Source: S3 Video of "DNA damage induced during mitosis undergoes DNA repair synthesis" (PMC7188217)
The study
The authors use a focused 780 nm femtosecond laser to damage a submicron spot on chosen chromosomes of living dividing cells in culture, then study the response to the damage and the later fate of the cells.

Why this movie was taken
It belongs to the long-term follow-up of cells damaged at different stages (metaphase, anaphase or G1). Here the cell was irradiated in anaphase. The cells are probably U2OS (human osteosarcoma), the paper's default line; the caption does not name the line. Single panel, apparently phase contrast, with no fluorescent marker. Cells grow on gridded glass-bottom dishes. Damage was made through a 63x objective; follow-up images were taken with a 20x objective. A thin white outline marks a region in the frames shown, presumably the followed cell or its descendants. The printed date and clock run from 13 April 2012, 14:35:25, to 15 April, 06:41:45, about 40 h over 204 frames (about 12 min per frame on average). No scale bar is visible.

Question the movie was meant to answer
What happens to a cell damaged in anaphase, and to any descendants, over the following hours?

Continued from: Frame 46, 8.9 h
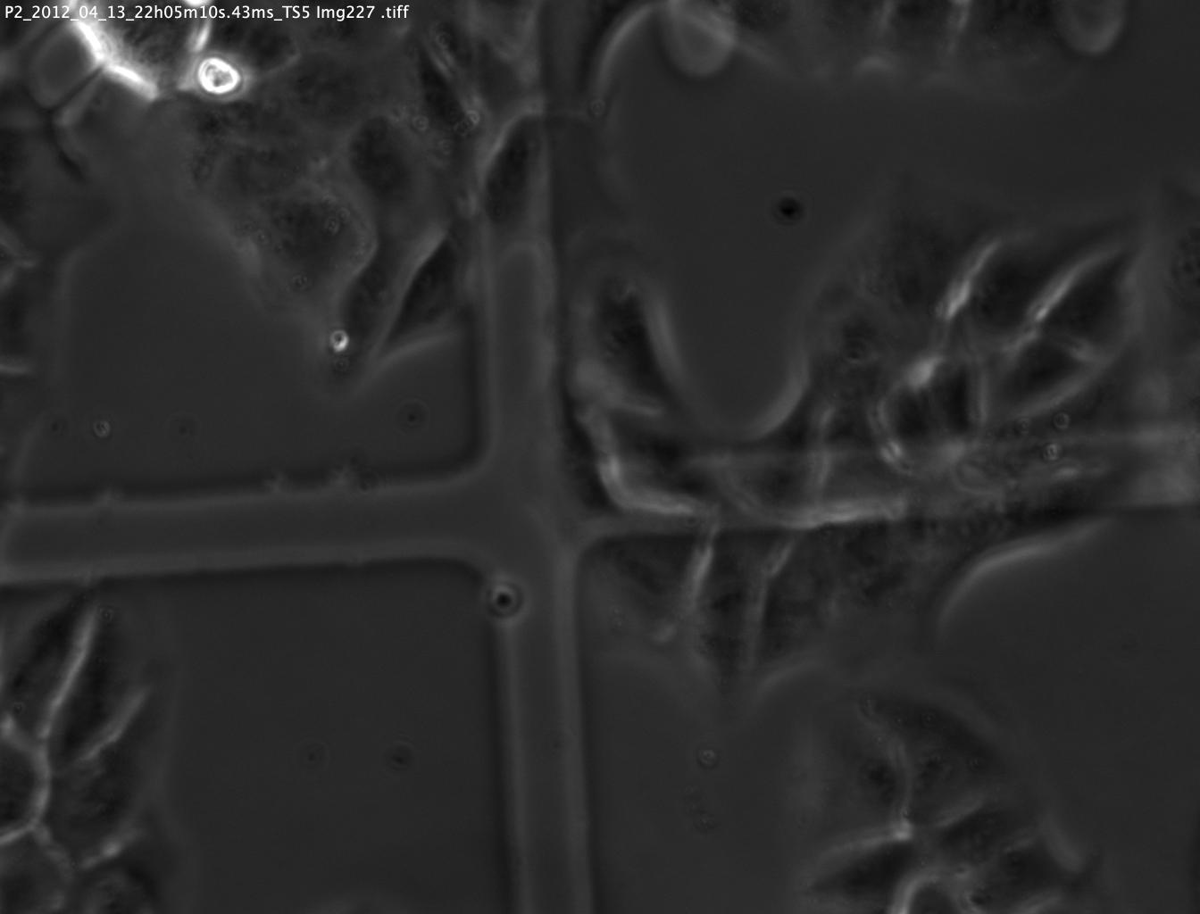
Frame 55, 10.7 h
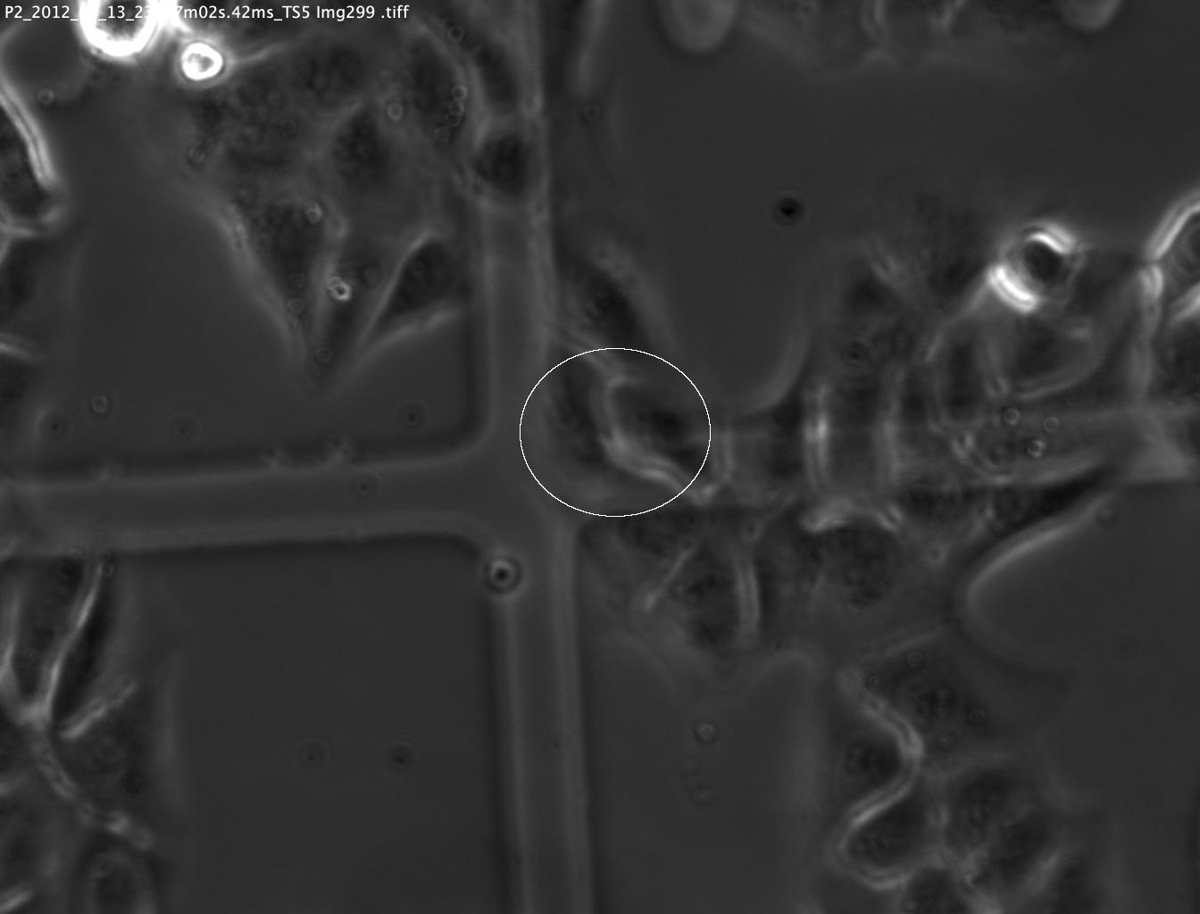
The irradiated cell's daughters remain a living interphase pair, about 9.4 h into the record by the printed clock. The outline encloses both: the left daughter broadens from a narrow strip into a flatter cell, while the right draws in from its stretched shape along the grid to a compact oval with dark, nucleolus-like bodies. Their shared border shifts gradually, probably as actomyosin tension and changing adhesions redistribute the cell edges. Neither sister rounds, blebs or detaches. At this age, no division is expected, so arrest still cannot be distinguished from normal interphase.

Neighbours continue to cycle. An island cell still spread at 10.3 h is a refractile sphere by 10.7 h, consistent with mitotic entry as Cdk1 activity drives cortical contraction. At the upper-left edge, a large cell rounds by 9.1–9.5 h and becomes lobed by 10.1 h, probably dividing, though blebbing death is possible. The small refractile cell beside it persists unchanged, further favouring a dying or dead cell.

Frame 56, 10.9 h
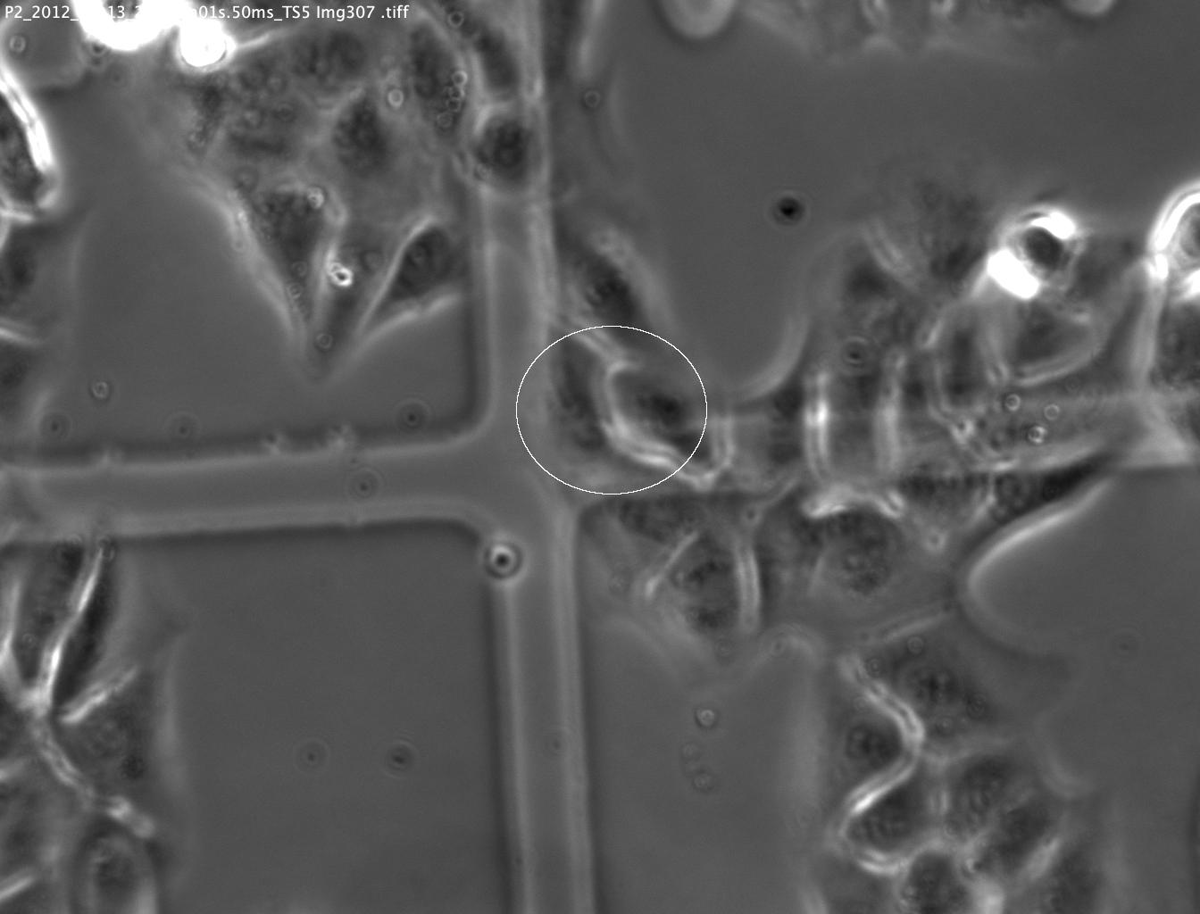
The irradiated cell's daughters show no clear change of state. They remain attached side by side as interphase cells. The left is still flat, and the right keeps its compact oval body and dark, nucleolus-like spots against the bright shared border. The brighter exposure makes that border and the granular cytoplasm stand out, so this is not evidence of renewed rounding, and the outline's small move matches a shift of the whole field. The partly hidden clock advances only about 2 min, so the absence of blebbing or detachment adds almost nothing about survival, and it cannot distinguish damage-induced arrest from normal G1 or S phase.

The island cell that rounded just before remains a refractile sphere with a dark centre, with no cleavage furrow or vigorous blebbing visible. This fits a mitotic cell still held by cortical tension and osmotic pressure while its spindle assembles, but no metaphase plate can be resolved, so early death remains possible. A furrow followed by respreading would settle it.

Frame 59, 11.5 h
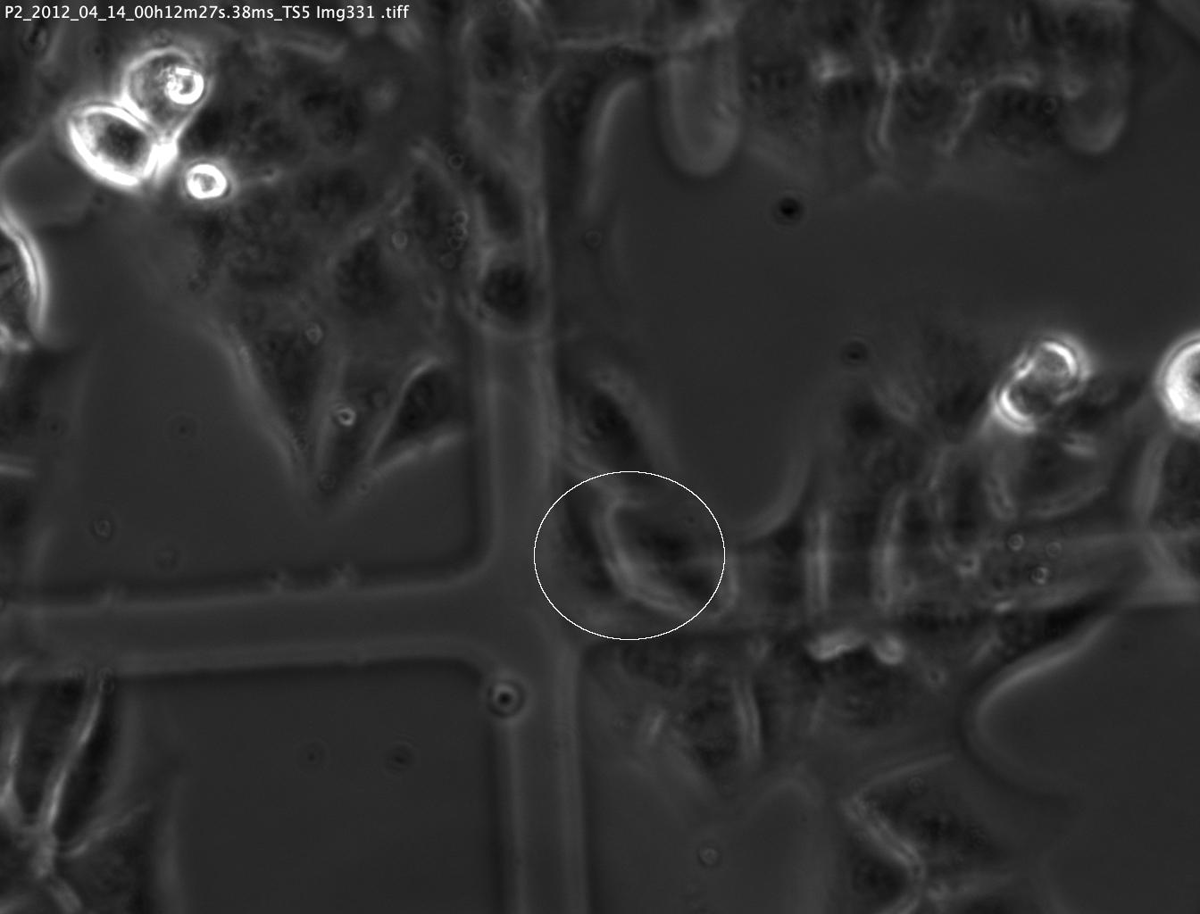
The irradiated cell's daughters remain attached interphase cells, about 9.6 h into the record by the printed clock. Their shared border persists, with no rounding, blebbing or separation; lower contrast explains their less distinct nucleoli. Two intermediate frames add only about a minute, and the last step about 12 min, so this is modest further evidence of survival.

The undamaged island cell changes state in that last step: its sphere becomes a two-lobed body pinched at the waist. This supports mitosis over early death. Probably, anaphase has begun and an actomyosin ring, positioned by RhoA activity at the spindle midzone, is cleaving it; separate chromosome masses are not resolvable, and respreading is still needed as confirmation. At the upper left, the field shift reveals two large refractile bodies beside the small persistent one; they may be daughters of the cell that rounded earlier, but a bright inclusion in one keeps death possible.

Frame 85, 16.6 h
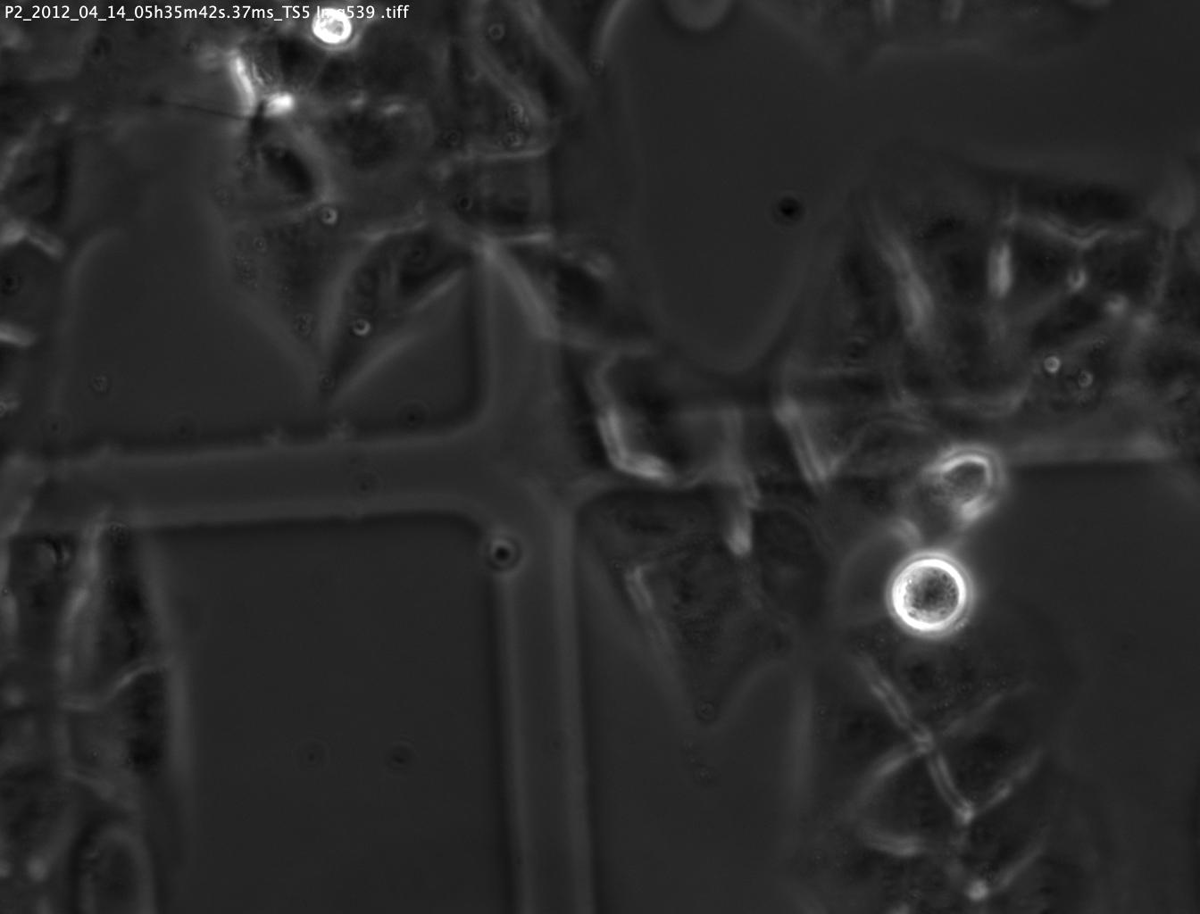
The irradiated cell's daughters remain attached in interphase, now about 15 h into the record by the printed clock. The outline encloses both until 13.0 h, and afterwards they can be followed by their place beside the grid crossing. Their bright border persists as an angular seam, with the left daughter as a narrow, dark-spotted strip on its outer side and the right as a compact cell on its island side. Neither rounds or retracts in this interval, while neighbours' mitoses show plainly in the same frames, so a missed division is unlikely; the sisters may simply not be due.

Neighbours keep cycling. The pinched island cell flattens by 12.3 h, confirming mitosis, and an upper-left neighbour rounds at 14.0 h and is flat by 14.8 h. At the island's lower edge, one cell retracts at 15.2 h, is a sphere by 15.4 h and is pinched in two by 16.0 h, about 40 min later; its products are elongating by 16.6 h. Just below it, a different cell, flat with visible nucleoli while the first one divides, pulls in at 16.2 h and is a sphere by 16.4 h, probably entering mitosis as Cdk1 raises cortical tension and dismantles adhesions.

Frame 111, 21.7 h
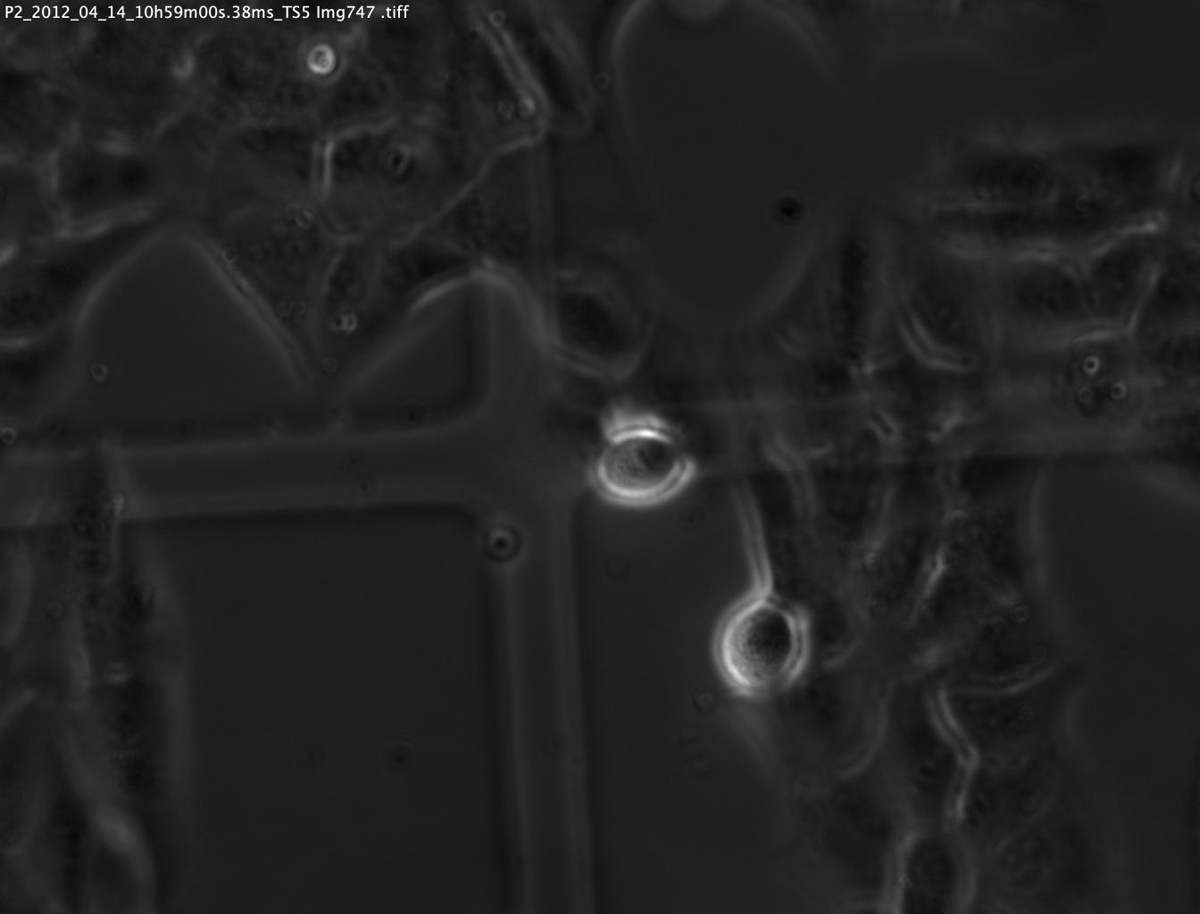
The irradiated cell's daughters remain flat while a neighbour against them enters mitosis, about 20.4 h into the record by the printed clock. The outline returns at 18.2 h and several times up to 20.9 h around both sisters, joined along their angular seam. By 21.1 h the flat cell just below the groove, probably the one with the bar-shaped nucleolus, pulls off the glass: its whole footprint becomes bare and a spindle-shaped, then oval, refractile body sits at the groove. Probably, Cdk1 activity has dismantled its adhesions and raised cortical tension. The sisters' dark bodies stay in place behind it, one on each side, partly hidden by its halo, so this is not their mitosis. At about 20 h old, neither has divided; a cycle longer than a day or a checkpoint delay both fit.

A second cell further below retracts by 20.9 h and is a tethered sphere by 21.7 h, probably also entering mitosis. The 16.6 h sphere becomes two-lobed by 16.8 h and flattens by about 18 h, confirming its division. An island cell beside the open glass is a sphere at 19.6–20.1 h, pinches near 20.5 h and flattens by 21.1 h.

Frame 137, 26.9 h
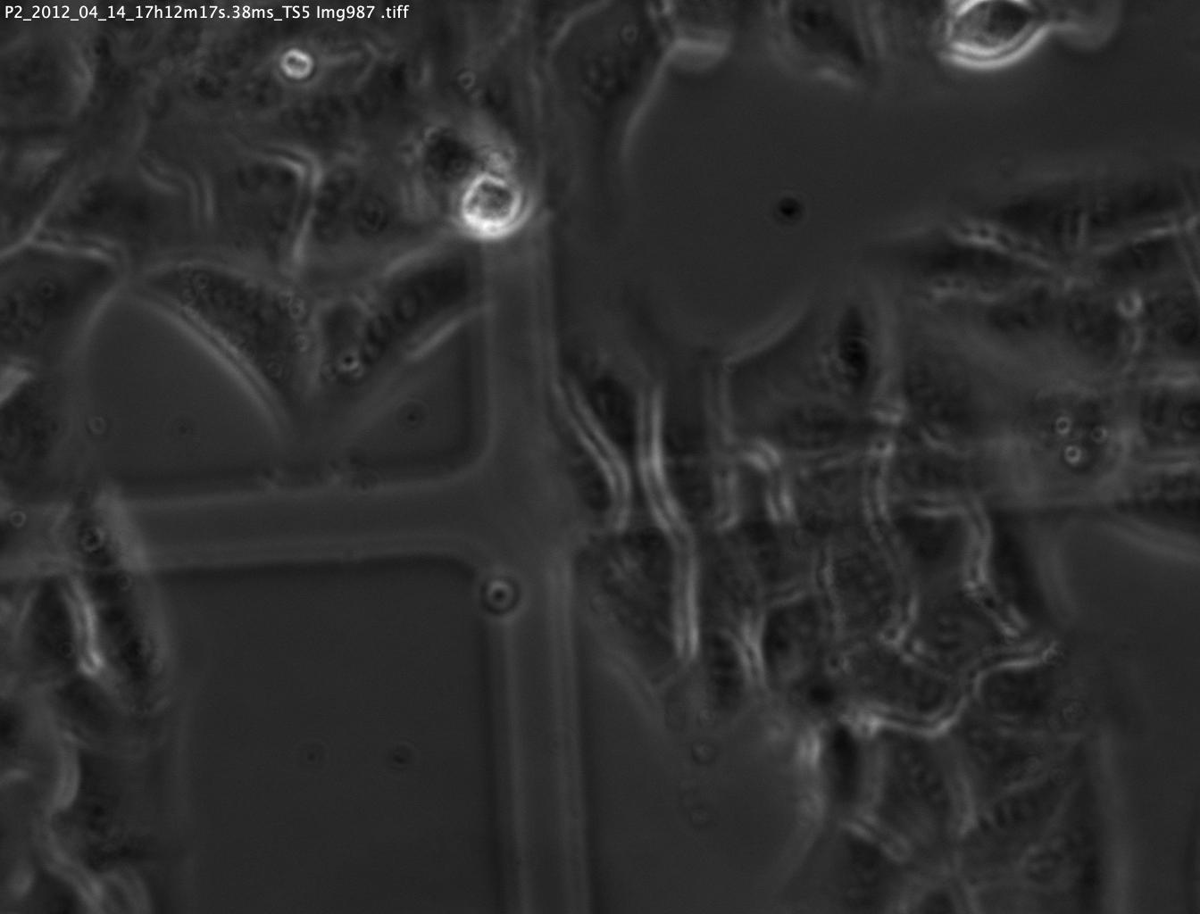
The irradiated cell's daughters are pushed apart as a neighbour divides against them, and neither divides by 26.9 h, about 26.6 h into the record by the printed clock. The rounded neighbour in the groove splits into two bodies by 22.3 h and both are flat by 22.5 h, about 1.4 h after it first retracted. One new cell respreads below the groove; the other wedges into the groove between the sisters. The authors' outline at 22.3–22.7 h, and again at 25.9–26.5 h, arches around that wedge, with one lobe on the sister beside the grid crossing and the other on the sister toward the island. Both lobes hold flat cells, so the sisters have survived a day in interphase but lost their shared border, probably because the respreading cell and the elongated neighbour above slide between them. This exceeds the roughly one-day cycle expected, so a G1 or G2 delay is possible, but ordinary slow cycling is too.

The tethered sphere is two-lobed by 22.3 h and flattening by 22.5–22.9 h around a curved seam. Neighbours keep cycling: a lower island cell rounds at 26.1 h and is flattening by 26.9 h. One upper-left cell rounds by 24.3 h, is still spherical at 25.1 h, then turns irregular and leaves a small refractile body beside a darker one. This could be blebbing cytokinesis with uneven respreading, or mitotic death.

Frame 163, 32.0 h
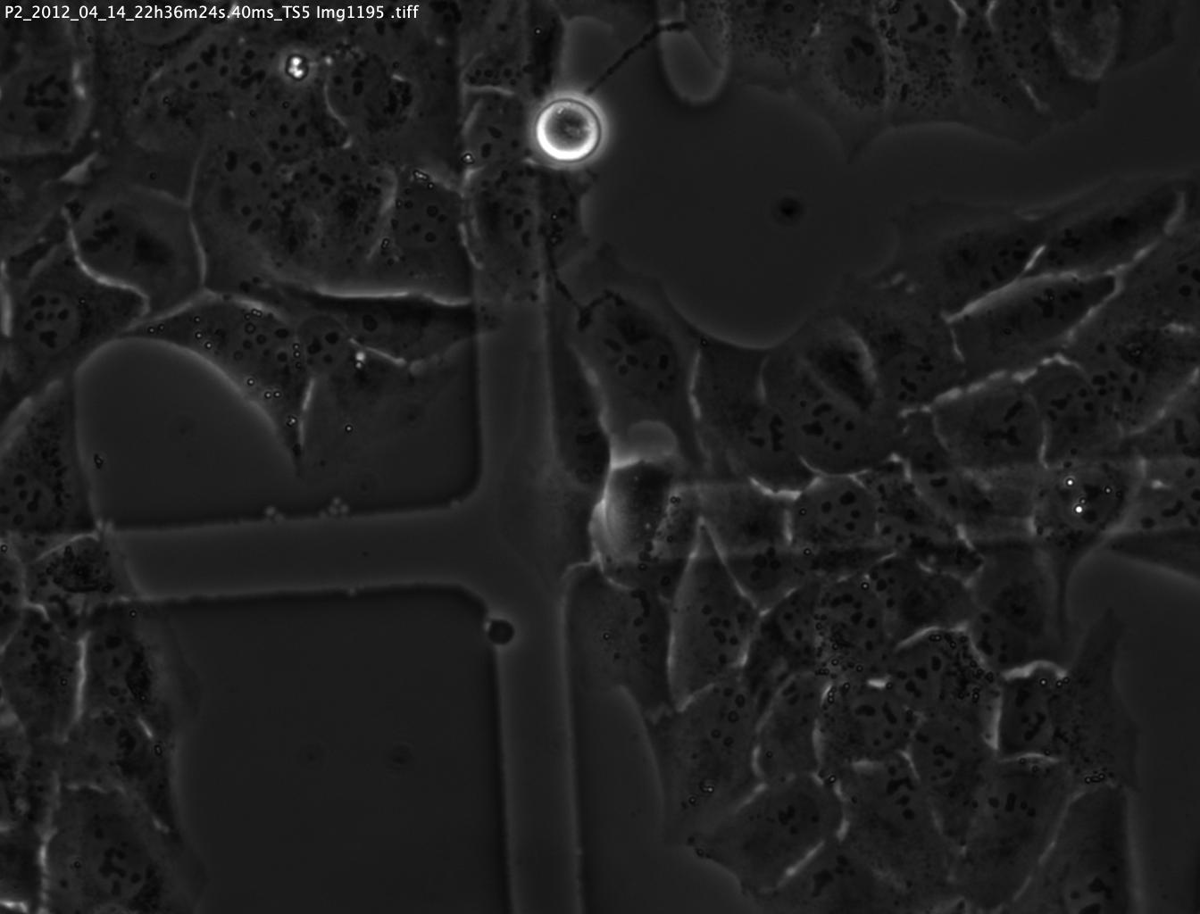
Both of the irradiated cell's daughters remain in interphase about 32 h into the record, still undivided. Outlines at 27.5–28.1 h mark them as separate flat cells, one along the grid edge and one toward the island, with the elongated neighbour from above lying between them. That neighbour lets go at its upper end by 28.2 h and shortens into a thick, refractile body at the grid line, without a furrow; stress contraction or failed spreading fit better than mitosis. As it withdraws, the island-side sister extends past it and moves up to the edge of the open glass by 29.8 h, probably by lamellar protrusion into the vacated space. The outline returns around this sister at 31.2 h, and sharp focus at 32.0 h shows a spread cell with several dark nucleoli. The other sister stays flat as a thin cell along the grid edge. The smooth lobe between the thick neighbour and the upper sister has no granules and is probably exposed glass.

Neighbours keep dividing: one rounds at 28.6 h and flattens by 30.2 h. The irregular upper-left cell, which could have been dying, respreads as two dark, flat bodies from 27.7 h, favouring division. Another cell retracts at 31.2 h and is a sphere by 31.6 h, trailing dark strands, probably retraction fibres that keep a rounding mitotic cell anchored.

